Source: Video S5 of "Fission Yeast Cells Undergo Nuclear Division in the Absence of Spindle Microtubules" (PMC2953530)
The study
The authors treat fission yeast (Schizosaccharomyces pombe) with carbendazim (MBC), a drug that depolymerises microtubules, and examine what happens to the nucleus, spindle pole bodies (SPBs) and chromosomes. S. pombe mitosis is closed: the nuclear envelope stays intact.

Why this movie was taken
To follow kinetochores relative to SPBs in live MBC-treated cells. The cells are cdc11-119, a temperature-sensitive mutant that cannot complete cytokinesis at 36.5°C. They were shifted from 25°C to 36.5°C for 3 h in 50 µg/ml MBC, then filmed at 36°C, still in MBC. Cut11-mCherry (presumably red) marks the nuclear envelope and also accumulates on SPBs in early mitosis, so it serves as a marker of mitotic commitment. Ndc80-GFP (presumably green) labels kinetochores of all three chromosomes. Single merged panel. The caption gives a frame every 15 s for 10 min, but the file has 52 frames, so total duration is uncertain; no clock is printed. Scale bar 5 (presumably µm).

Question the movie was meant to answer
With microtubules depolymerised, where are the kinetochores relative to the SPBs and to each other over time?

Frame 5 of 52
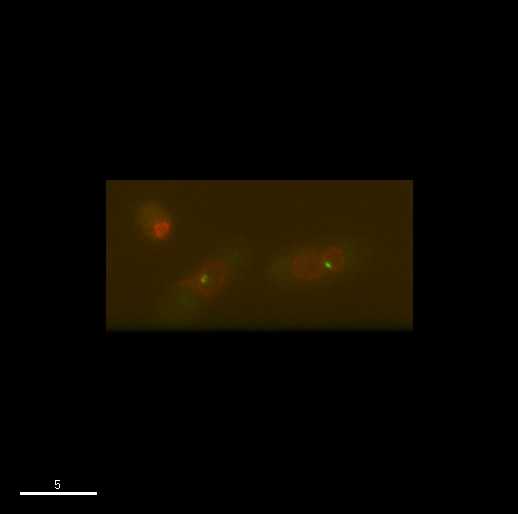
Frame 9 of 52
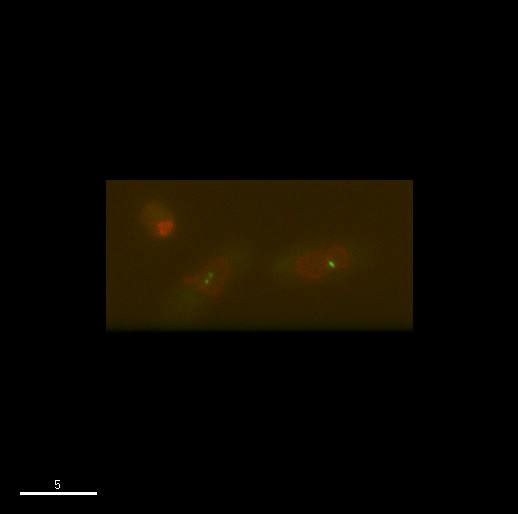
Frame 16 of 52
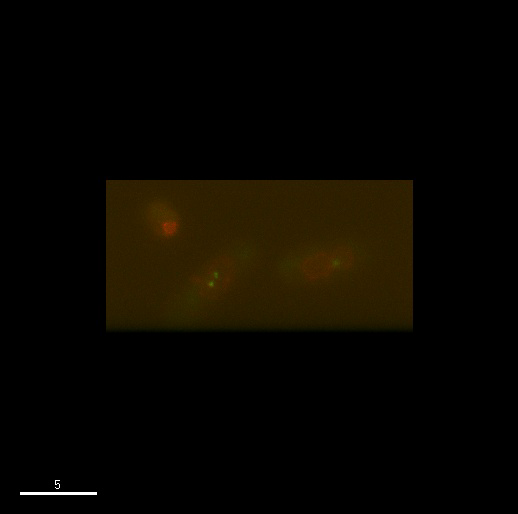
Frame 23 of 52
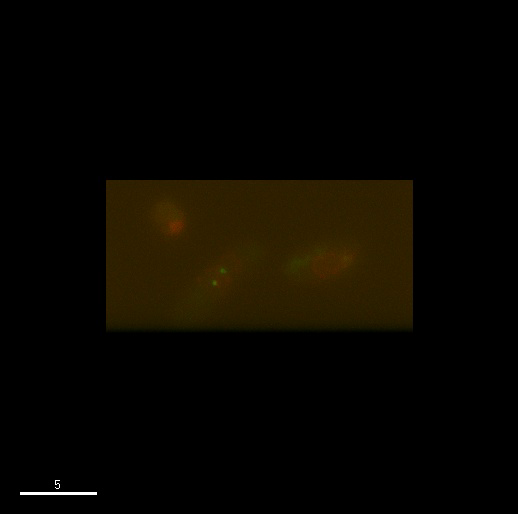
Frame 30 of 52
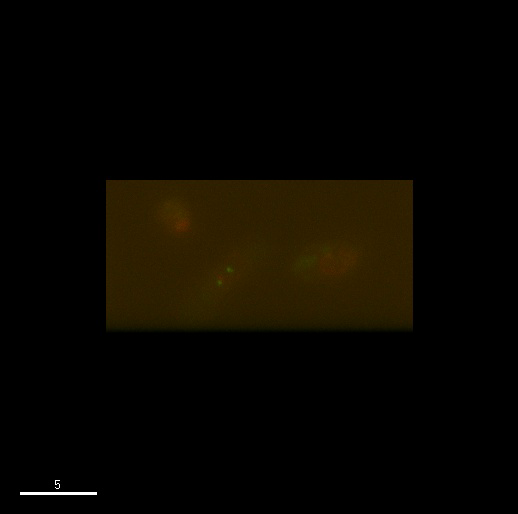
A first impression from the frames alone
One kinetochore cluster becomes two cohesive groups about 1 µm apart although MBC should have removed spindle microtubules. Seen: one elongated Ndc80 cluster (parts about 0.3 µm apart by the printed bar) resolves into two foci. They reach about 1 µm and hold there, and the same spacing is seen again at the end. Neither group scatters in the readable frames. Known: spindle microtubules normally push SPBs apart and recapture centromeres released at mitotic entry. Inference: each group may stay tethered to its own SPB while the SPBs separate by an envelope-based, chromatin-based or actin-based route, so sisters could be partitioned without a spindle. Alternatives are residual MBC-resistant microtubules, three centromeres divided unequally between the foci, or one untethered cohesive group. This rests on one cell, and Cut11 marks only one of the foci.

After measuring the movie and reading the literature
Kinetochore cluster splits in two without visible spindle
In one yeast cell treated with a microtubule-removing drug, the chromosome attachment points split into two tight groups about 1 µm apart, and the source paper already shows this event and explains it by the groups staying on separating spindle pole bodies.

The decisive tests, tubulin, a lasting SPB marker and a tagged single centromere, cannot be run on this cell. What can be said comes from this movie, its sister movie S4, and the paper.

Seen in this one cell: an Ndc80 cluster, whose parts lie about 0.3 µm apart in frames 1-5, becomes two compact foci 0.95-1.11 µm apart in frames 21-33. Focus is lost in frames 34-49, and the gap is 0.99-1.04 µm when it returns. Brightness is near equal in frames 21-26 and 52 but not outside them; the lower focus dims to 0.38 of the other by frame 33. Equal sharing of sisters is therefore compatible with the images but not shown by them.

Video S4 has the SPB marker Sad1-DsRed. Across both movies 5 of 7 cells with Ndc80 show two lasting foci, and a passage from one to two is seen in 2 of 7. In 4 of 4 two-focus S4 cells, Sad1 signal sits on both foci far above random places. Three of these gaps grow; one shrinks from 2.24 to 1.39 µm. Weak points are the bottom-left cell, where 17% of foci lie over 0.5 µm from a detected Sad1 peak, and the upper-right cell, where a second Sad1 peak without a second Ndc80 focus appears in 8 of 70 frames. No spindle is visible in S2 (1 cell), against a clear one in S1 (1 cell), although tubulin and Cut11 share a colour there. Remnants under 1 µm stay possible in this cell.

The paper reports the event. Figure 5D shows the dots moving apart, apparently in this very cell, the text describes centromeres staying with separating SPBs, and Figure 7 draws the reader's inference as the model. It has already done most of the proposed checks: Sad1 co-imaging, cen1 segregation (100% separated, 73% to different DNA masses), tubulin imaging, kinesin-5 and tubulin mutants, and latrunculin, which holds two-SPB cells at 23% against 64%. What generates the force remains open: actin is needed, but no nuclear actin structure was found.

One small mismatch: the paper says 'only after' Cut11 leaves the SPB, whereas here the first 0.2 µm of parting overlaps the Cut11 fall. This is one cell near the resolution limit among ruffling envelope patches, and the main movement does follow the fall. The finding is real and well read, but it is the paper's own result.

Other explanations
1) Short MBC-resistant microtubules between the SPBs: about 15%. For: stained remnants under 1 µm, the size of this gap; S2 cannot see a very short bundle. Against: gaps of 2.5-3.6 µm in 2 S4 cells; two masses in 28% of MBC-treated cdc11-119 cut7-446 cells, and nuclear fission in nda3-KM311. Not tested in this cell.
2) Three unseparated centromere pairs divided unequally: about 15% for this cell. For: unequal brightness outside frames 21-26 and 52, and in the paper 27% of binucleates do not put cen1 in different masses. Against: 100% cen1 separation, near equality when both foci are sharp.
3) One group free of any SPB: about 5%. Against: Sad1 at both foci in 4 of 4 S4 cells. Not testable in S5.
4) SPBs already apart at frame 1 and the cell turning: about 10%; distances are projections and foci are already about 0.3 µm apart. Against: growth in 3 of 4 S4 cells; but 1 of 4 shrinks, so turning does occur or SPBs approach.
5) Drift, splice or focus artefact: under 2%.
These are not mutually exclusive.

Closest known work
PMC2953530 (the source; passages opened): same movie, event and explanation. PMC2953529 (its synopsis, opened): same explanation. Left as new: nothing of substance, only numbers for a plotted event. PMC9616734 and PMC7618776 were not opened (listings): interphase centromere clustering at SPBs. Five searches listed nothing nearer.

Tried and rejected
Drift (distance is internal) and splices: rejected. Scattering in frames 34-49: no sign of it when focus returns, but not followed. Stable equal brightness: withdrawn, it holds only in frames 21-26 and 52. 'Every two-focus S4 cell moves apart': withdrawn, 1 of 4 shrinks. Cut11 returning to the SPB: not accepted. A check crop missed the cell. S7 has no kinetochore label.

